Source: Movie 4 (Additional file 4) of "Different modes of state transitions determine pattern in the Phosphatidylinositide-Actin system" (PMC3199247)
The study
The authors depolymerize actin in Dictyostelium discoideum cells with latrunculin A, an inhibitor of actin polymerization, rinse the drug away, and film how actin reorganizes at the substrate-attached cell surface in relation to PTEN, the phosphatase that converts PIP3 to PIP2 and marks the tail of migrating cells.

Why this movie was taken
To record both labels together in one cell recovering from 5 µM latrunculin A. The cell co-expresses GFP-PTEN (methods: in a PTEN-null background) and mRFP-LimEΔ, a label for filamentous actin. TIRF microscopy shows mainly fluorescence close to the substrate-attached surface, including membrane-bound PTEN. Left panel: merge, PTEN green and actin red. Middle: GFP-PTEN alone. Right: mRFP-LimEΔ alone. Frames are 1 s apart; the printed clock, in seconds, runs from 0 to 1395. The scale bar is not labelled in the movie; it is 10 µm in the matching figure.

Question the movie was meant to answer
How are filamentous actin and PTEN distributed over the attached surface during recovery, do these distributions change with time, and how do they relate to each other?

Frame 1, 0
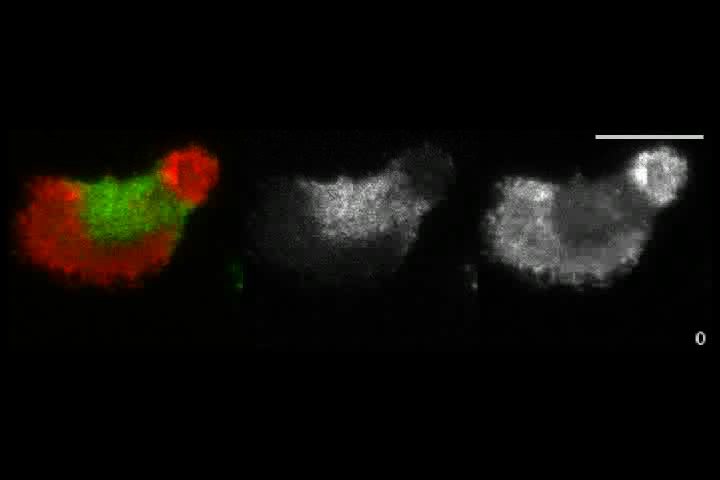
The membrane of this Dictyostelium cell pressed against the glass already carries two complementary territories. PTEN, brightest along the concave flank, occupies an area where LimEΔ is weak, while a filamentous-actin-rich area that is poor in PTEN wraps around it on the other sides. A rounded lobe at one end, probably a protrusion of the same cell, is also rich in actin and nearly free of PTEN.

In migrating cells, PI3-kinase makes PIP3 toward the front, where actin polymerizes, and PTEN binds the membrane at the flanks and tail, converting PIP3 to PIP2. PTEN shuttles between cytosol and membrane, so its TIRF signal mainly reports the bound pool. Latrunculin A sequesters actin monomers and lets filaments disassemble; after washout, monomers become available again. The experiment asks how actin and PTEN then pattern the surface without an imposed gradient.

Recovery is clearly under way: the actin area is textured, with bright patches and a ragged, finely spiked margin, as expected of rebuilt filaments rather than only diffuse label. The PTEN area still shows dim LimEΔ, either sparse cortical actin or unbound label. One frame cannot tell whether this is fixed polarity or one moment of a moving pattern, nor whether actin excludes PTEN or both follow PIP3, which is unlabelled here.

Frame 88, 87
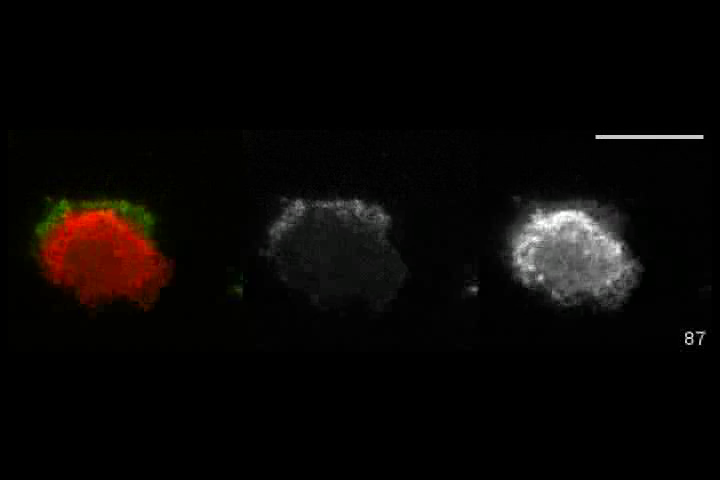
The two territories turn out to be a moving, reversible pattern rather than fixed polarity. First PTEN gains ground: within about 30 s the rounded actin-rich lobe loses its filaments and PTEN spreads to cover over half of the attached membrane, before that corner withdraws. Meanwhile actin builds a brighter band along its border with PTEN, and from about 45 s this front bulges into the PTEN area at roughly 2-2.5 µm per minute, leaving weaker LimEΔ behind it, like an actin wave.

By clock 87 PTEN is only a thin, dimmer rim. Its area is squeezed from both sides, because the PTEN-covered edge also retracts, trailing thin fibres, while the opposite, actin-rich edge moves outward.

The front probably advances by new polymerization. PTEN starts leaving before it arrives: outside the dense actin, bound PTEN thins by about 40% between 18 and 72, and most spots the front reaches have lost much of their PTEN before LimEΔ rises steeply. A rise in PIP3 could explain this, since PIP3 weakens PTEN's membrane binding in other work [PMC6203803], but PIP3 is unseen and what drives what is unresolved.

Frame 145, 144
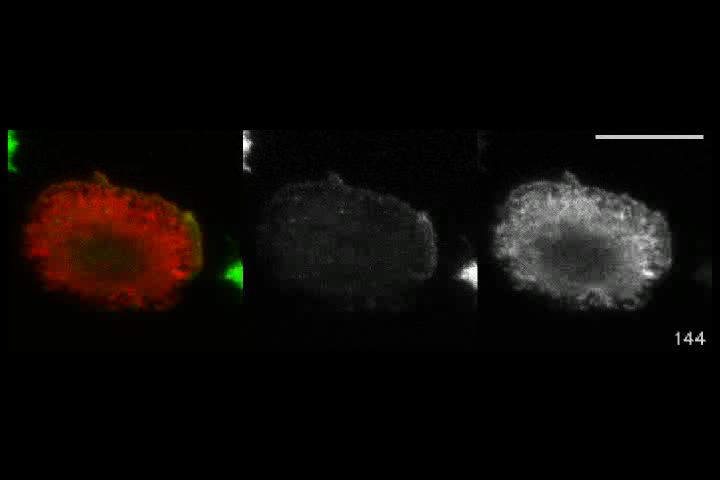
The actin wave has reached the cell border and used up the PTEN territory, so almost the whole attached membrane is now in the PTEN-poor state. PTEN's rim breaks up by clock 96, lingers on one flank at 105 and is nearly gone by 117. Neighbouring cells still show strong PTEN, which argues against bleaching or lost focus.

As the front meets the border, the cell spreads: its attached area grows by roughly half, mostly after 105. Actin polymerization probably now pushes the edge outward instead of advancing across the membrane.

Behind the front, the centre keeps losing LimEΔ, leaving a broad actin ring, yet PTEN does not return there. Low filamentous actin is therefore not enough to recruit PTEN; persisting PIP3 could keep it off, though PIP3 is unseen.

From about 126, a thin new PTEN strip lines one advancing edge, just outside the dense actin. It may be freshly attached membrane or the start of PTEN's return.

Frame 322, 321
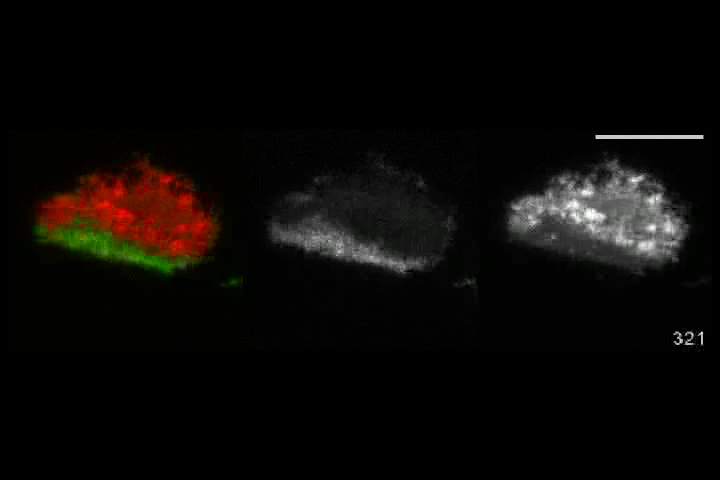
PTEN has returned to the attached membrane, beginning at the cell border. Until about clock 204 the cell holds its PTEN-poor state, a broad actin ring around a LimEΔ-poor centre. The thin PTEN strip noted earlier fades, so it was not the start of PTEN's return. By 231 PTEN lines a different, concave flank, and by 291 it has widened into a zone nearly 3 µm deep.

As PTEN spreads inward, the membrane it covers loses dense actin, while a bright, patchy actin band retreats along most of the moving boundary. This reverses the earlier actin advance. The long-lived actin-poor centre does not nucleate PTEN, again indicating that scarce filaments alone are insufficient. Perhaps PTEN binding spreads by self-reinforcement, each molecule converting nearby PIP3 to PIP2, which favours more binding; PIP3 does suppress PTEN binding in other work [PMC6203803]. PTEN on the free cell surface, outside this view, could also spread in across the border.

The cell becomes polarized as well: the PTEN-covered edge retracts about 3 µm between 231 and 321, while the actin-rich side pushes outward, mostly by 291, like a front and tail. Retraction dominates, and the attached area shrinks by about a quarter.

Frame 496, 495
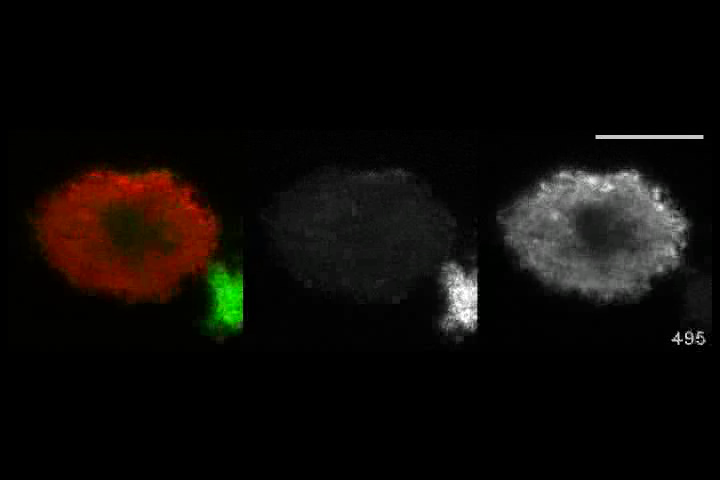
PTEN's inward spread has failed: the boundary reverses a second time and actin retakes the whole attached surface. PTEN first gathers in one withdrawing corner, near 336-342. By clock 351 dense, patchy actin has advanced into the PTEN zone while the cell's outer edge retracts, leaving PTEN only as a dim rim, nearly gone by about 363. The front-and-tail polarity was therefore transient. The neighbour's PTEN stays bright, so this loss is specific to this cell.

With PTEN off, the cell respreads, mainly from about 360 to 420, and its attached area ends roughly half larger than at 351. The dense actin patches give way to a more even, broad ring as the centre loses LimEΔ, most widely at about 438–465. Faint, uniform PTEN signal persists across that centre, arguing that it has not lifted off the glass.

The PTEN-poor state now holds for about two minutes, as before, suggesting an excitable switch. Persisting PIP3 could sustain it. By 495 actin brightens along one edge with a trace of PTEN, too weak to call a return.

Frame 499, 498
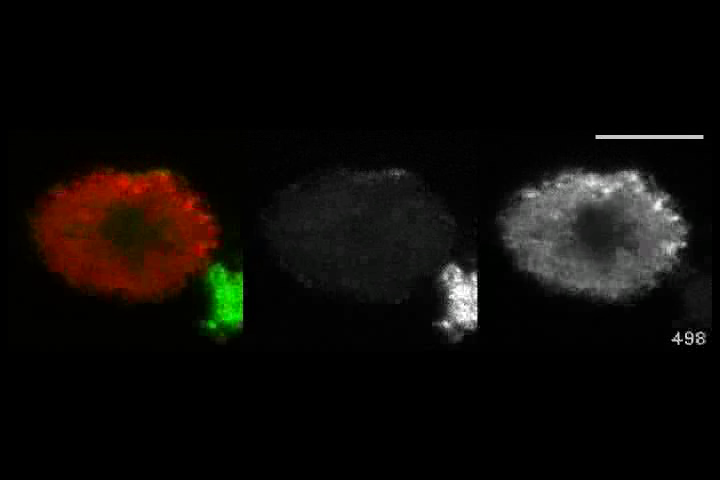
The cell is still in its PTEN-poor state. Over these three seconds the broad filamentous-actin ring, its LimEΔ-poor centre and the attached outline stay essentially the same, as expected when the switches between states seen so far take tens of seconds.

The trace of PTEN at the cell border persists and looks slightly stronger at one spot, along the same edge where LimEΔ is brightest and patchy. That difference is close to frame-to-frame flicker, so it does not yet show that PTEN is returning. If it is an early stage, PTEN would again be starting at the border rather than in the actin-poor centre, where its signal remains faint and even. The earlier strip that faded shows that such a trace can also come to nothing. What would tell them apart is whether PTEN widens inward while the dense actin beside it withdraws.

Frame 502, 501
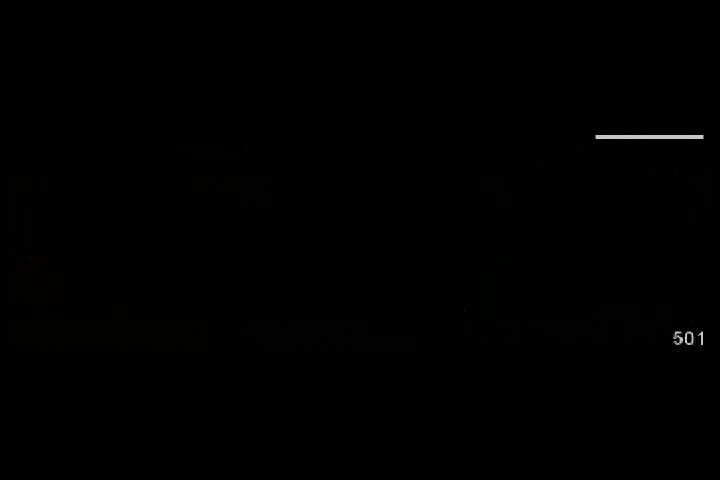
The state of the cell at clock 501 cannot be read, because both labels vanish together within three seconds, and so does the neighbour's strong PTEN. This is almost certainly a blank exposure or a gap in the recording rather than a response of the cell. PTEN leaving the membrane would not remove LimEΔ as well, and filament disassembly would still leave unbound label near the glass. Detachment would have to strike two separate cells at once, whereas the changes seen so far took tens of seconds and were not shared with the neighbour.

The PTEN-poor state with its broad actin ring therefore stands as last seen at 498, and nothing here shows that it has ended. Whether the PTEN trace at the cell border grows inward or fades remains open. When signal returns, any difference from 498 should be read as having built up unseen during the gap, not as a sudden switch.

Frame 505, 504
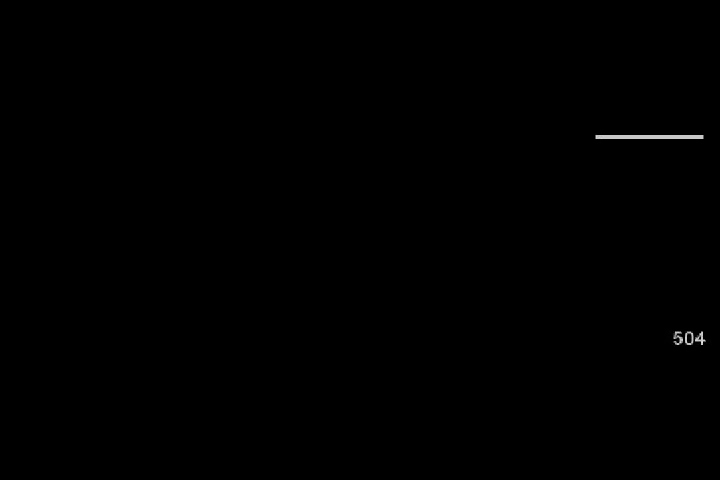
The cell's state remains unreadable at clock 504: neither PTEN nor LimEΔ gives any signal, even from unbound label, and the neighbour is dark too. The faint remnants at 501 are gone, but they were image residue, not fading PTEN or actin, so their loss says nothing about the cell. A blackout shared by both labels and both cells, while the clock keeps running, still points to missing exposures rather than a response to latrunculin washout.

The cell has probably changed little so far. At the roughly 2 µm per minute measured for the earlier actin front, a boundary would move only about 0.2 µm in the six seconds since 498. The PTEN-poor state with its broad actin ring is therefore the best guess, but it is an inference, and a longer gap could hide a full switch. Whether the PTEN trace at the cell border is growing stays open.

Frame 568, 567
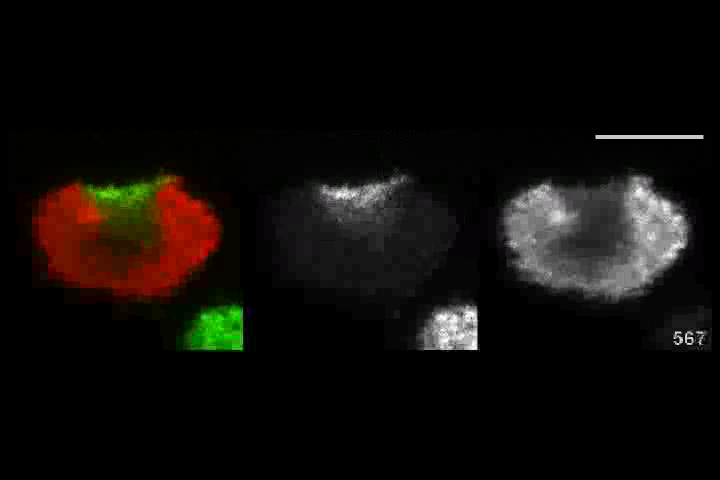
PTEN has returned to the attached membrane, again at the cell border, so the PTEN-poor state ended unseen between clocks 498 and 567. PTEN now lines a concave edge about 8 µm long, strong over the outer 2 µm and fading toward the cell centre. Dense actin is missing along this stretch, so the former LimEΔ ring has opened into a horseshoe whose arms flank the PTEN zone, with a bright actin patch at one inner corner. The neighbour's PTEN is also back, confirming that the blackout was a recording gap.

The far part of the actin-poor centre still lacks strong PTEN, which fits binding that spreads inward from the border, probably by consuming PIP3, rather than starting wherever filaments are scarce. The concavity suggests tail-like retraction there, but the gap hides its timing and whether actin withdrew before PTEN bound. The earlier trace may have seeded this zone, though continuity is unproven.

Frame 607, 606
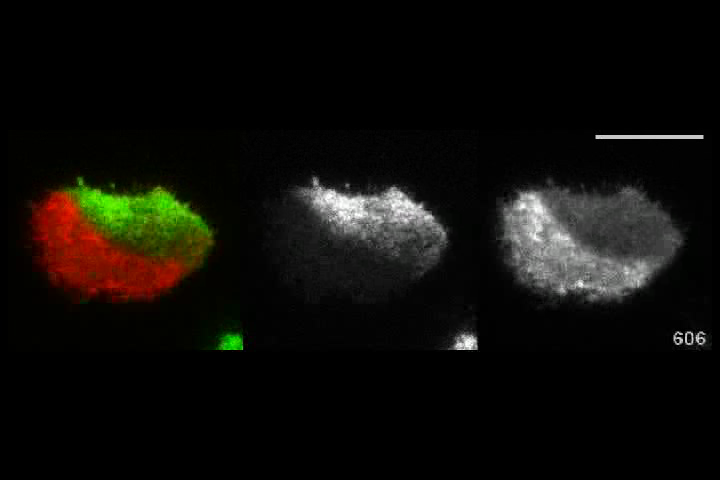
PTEN is converting the recovering cell from the border inward, now on a large scale: its zone has grown to cover nearly half of the attached membrane. Until about clock 585 it mainly deepens into the formerly actin-poor centre. It then runs along the cell edge beside one horseshoe arm, outflanking the dense actin there, and by 606 that arm has lost most of its LimEΔ. This edge spread covers several micrometres in about 20 s, much faster than the earlier actin front, so actin probably disassembles in place rather than sliding away. At the arm's tip, LimEΔ is already low where PTEN is still dim, hinting that PTEN builds up as or after actin is lost.

Meanwhile actin refills the far part of the centre that strong PTEN had not reached, so the two territories now meet along one diagonal boundary. The outline retracts only slightly, so this takeover does not need tail withdrawal. Local PIP3 depletion could drive it, though PIP3 is unlabelled.

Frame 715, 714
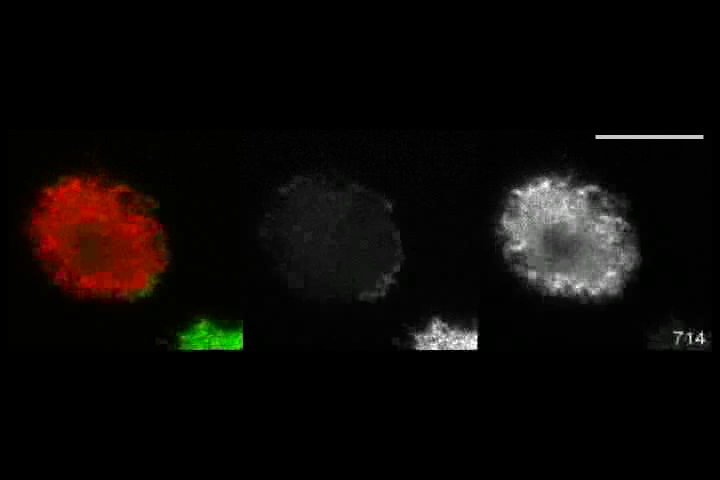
PTEN loses the membrane for the third time, and the cell switches back to its PTEN-poor state. PTEN first completes its spread: by clock 624 it has filled the far tip, where LimEΔ was already low and PTEN dim at 606. This supports actin loss preceding strong PTEN binding there.

The reversal then starts mainly with retraction. From about 624 to 660 the PTEN-covered edge pulls in by several micrometres, leaving a fibre behind at 642, while the bright actin band at the boundary moves little. PTEN also dims, and by 660 only a rim about 1 µm wide remains. Dense actin fills most of that rim by 678, and afterwards the cell respreads modestly and a LimEΔ-poor centre reopens by 714, without PTEN. The neighbour stays PTEN-rich.

Actin takeovers have now finished near 117, 363 and 678, suggesting a loose four-to-five-minute cycle, probably an excitable PIP3 circuit with a recovery time. Traces of PTEN persist at one border.

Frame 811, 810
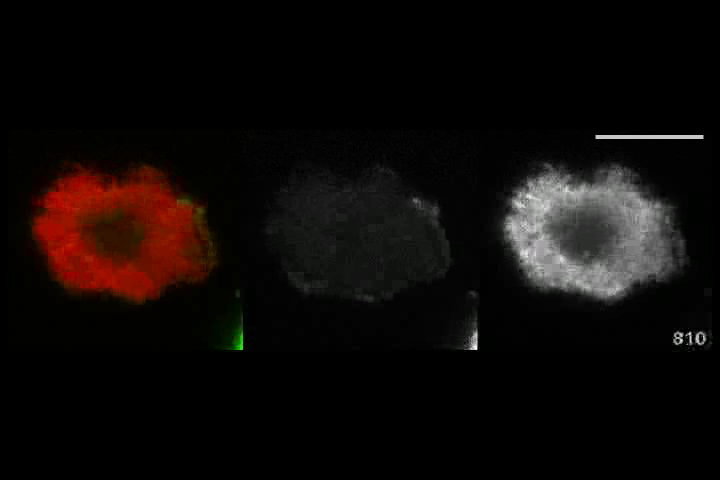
The cell spreads strongly while staying in its PTEN-poor state. Its attached area grows by roughly a third from clock 714 to 810, almost entirely toward the side carrying the PTEN traces, where the edge advances about 4 µm while the opposite edge barely moves. The bright actin patches smooth into a broad ring, and the LimEΔ-poor centre widens and extends in the same direction without gaining strong PTEN. Polymerization at the ring's outer side and disassembly at its inner side would explain this.

A faint PTEN rim up to about 1 µm wide lies just outside the dense actin as that edge moves, shifting along it but not deepening inward. PTEN here marks an advancing border, so it is not simply a tail marker; newly attached membrane may bind it briefly until actin follows. A new notch between two lobes has no strong PTEN, so concavity alone does not recruit it.

The PTEN-poor state has again lasted about two minutes. PTEN brightens slightly at one shoulder by 810, not yet a return.

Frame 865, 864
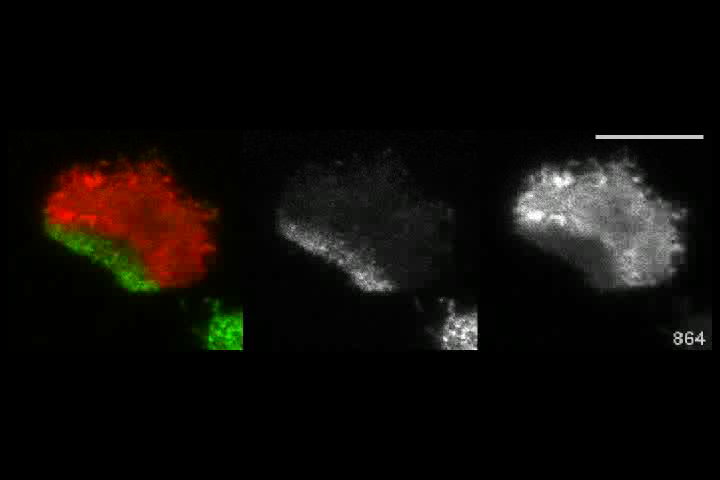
PTEN returns to the attached membrane for the third time, ending a PTEN-poor state of a little over two minutes. It starts from a faint trace at the border by clock 819, not at the advancing shoulder, where the PTEN rim fades. By 828 the LimEΔ ring has opened there. Which comes first is unclear: the trace overlaps actin that is still fairly dense, but PTEN strengthens only as that actin is lost.

PTEN then spreads mainly along the edge, reaching about 11 µm by 864, while its zone stays only 2-3 µm deep. From about 837 actin refills the LimEΔ-poor centre and bright patches form at the boundary, so PTEN does not take the centre. Renewed polymerization, perhaps with fresh PIP3, may be blocking it.

The PTEN-covered edge retracts about 3 µm, mostly after 837, while the opposite edge holds, giving tail-like polarity without a clear advancing front. PTEN returns near 231, before 567 and near 828 fit the loose five-minute cycle.

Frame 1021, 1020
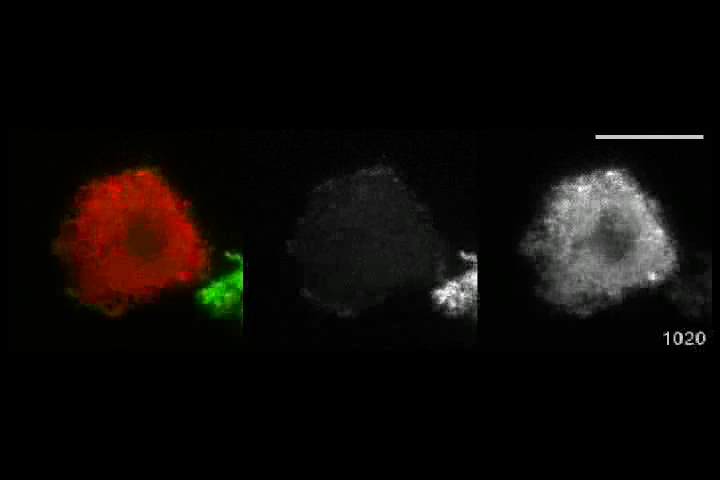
PTEN fails to take over the attached surface, and the cell completes a fourth switch to the PTEN-poor state. PTEN first still gains ground along the border. By clock 891 it rims the actin-rich lobe at one end of its zone, and by 915 that lobe has lost its dense actin and PTEN covers it. Inward, however, bright actin holds the boundary.

Retraction then squeezes the PTEN zone while actin fills parts of it. By 942 PTEN remains mainly on a withdrawing, tail-like corner, and by 969 only as a dim rim. The corner pulls in about 3-4 µm in all.

From 969 the compact cell spreads by roughly a third, partly back over ground its PTEN-covered edge had vacated, so a former tail becomes an advancing edge. Actin patches smooth out and a LimEΔ-poor centre reopens by 1020, without PTEN. The nearby neighbour stays PTEN-rich, so each cell switches on its own.

Completion near 970-990 follows 678 by about five minutes, supporting an excitable cycle, probably PIP3-based.

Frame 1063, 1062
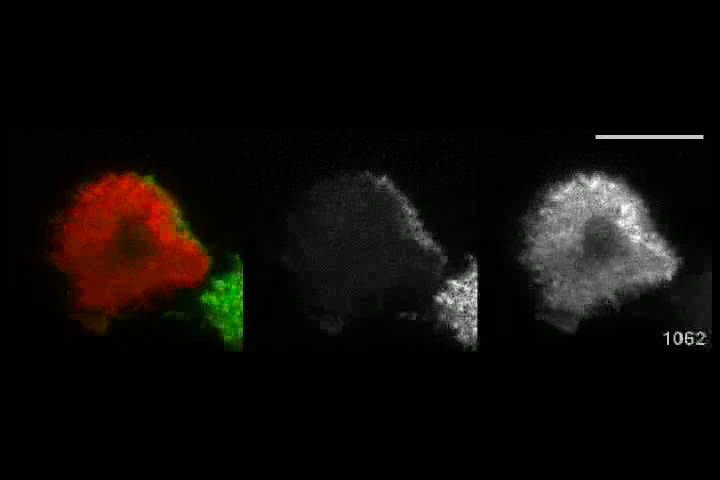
PTEN begins a fourth return at the cell border, this time after a PTEN-poor state of only about 60-90 s, so the roughly two-minute duration of the earlier ones is not fixed. Flickering PTEN traces appear along one flank near clock 1035 and become a nearly continuous thin line by 1047. By 1062 PTEN is stronger, over about 10 µm of edge but only about 1 µm deep.

Actin responds along the same flank. LimEΔ first brightens there at 1041-1047, close to the edge, then gathers into dense patches. By 1062 these patches lie just inside the PTEN rim, while the outermost membrane has lost dense actin. PTEN therefore strengthens as edge actin is lost, although its first traces come earlier. Local actin assembly may accompany the new boundary rather than simply oppose PTEN.

This flank flattens and withdraws slightly, unlike the advancing rim at 714-810, which favours a true return. The LimEΔ-poor centre still recruits no strong PTEN. A small, actin-dim lobe extends elsewhere.

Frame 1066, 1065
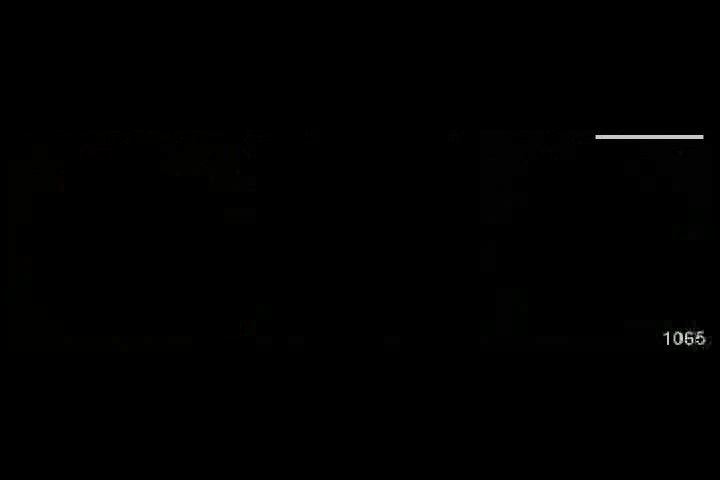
The cell's state cannot be read at clock 1065: PTEN and LimEΔ vanish together within three seconds, and so does the neighbour's strong PTEN. As at 501, this is almost certainly a missing exposure, since neither PTEN release nor filament loss would darken both labels in two cells that switch independently.

The last readable state, at 1062, therefore stands: an early PTEN return about 1 µm deep along one flank, with dense actin patches just inside it. Three seconds is probably too short for much change. Even the fast edge spread seen near 585-606 would carry PTEN only about a micrometre along the border, and less inward. A longer gap matters more, because earlier PTEN spreads and reversals each took roughly one to two minutes and could pass unseen.

Whether this rim deepens as the actin beside it withdraws, or is blocked by that actin as after 837, remains open.

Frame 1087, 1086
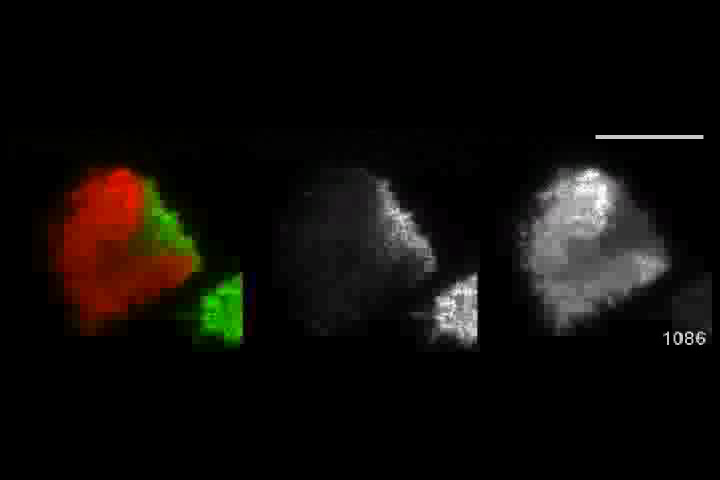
PTEN's fourth return has continued through the recording gap. In the 24 s since clock 1062, the PTEN rim along the same flank has deepened from about 1 µm to roughly 2 µm of strong signal, fading further inward, while its length stays near 10 µm. The neighbour's strong PTEN is back too, confirming missing exposures rather than a cell response.

The dense actin patches that lay just inside the rim did not hold PTEN back along the middle of the flank. LimEΔ is now low there and the ring has opened toward its actin-poor centre, leaving two arms, with the brightest actin bordering PTEN on one arm. The LimEΔ-poor wedge reaches deeper than strong PTEN, and PTEN is only weak near the centre. This again fits actin loss preceding strong PTEN binding, perhaps with PTEN spreading as it consumes PIP3, although the gap hides the order. At the other arm's tip, a thin PTEN edge overlaps fairly dense actin, so exclusion is not absolute.

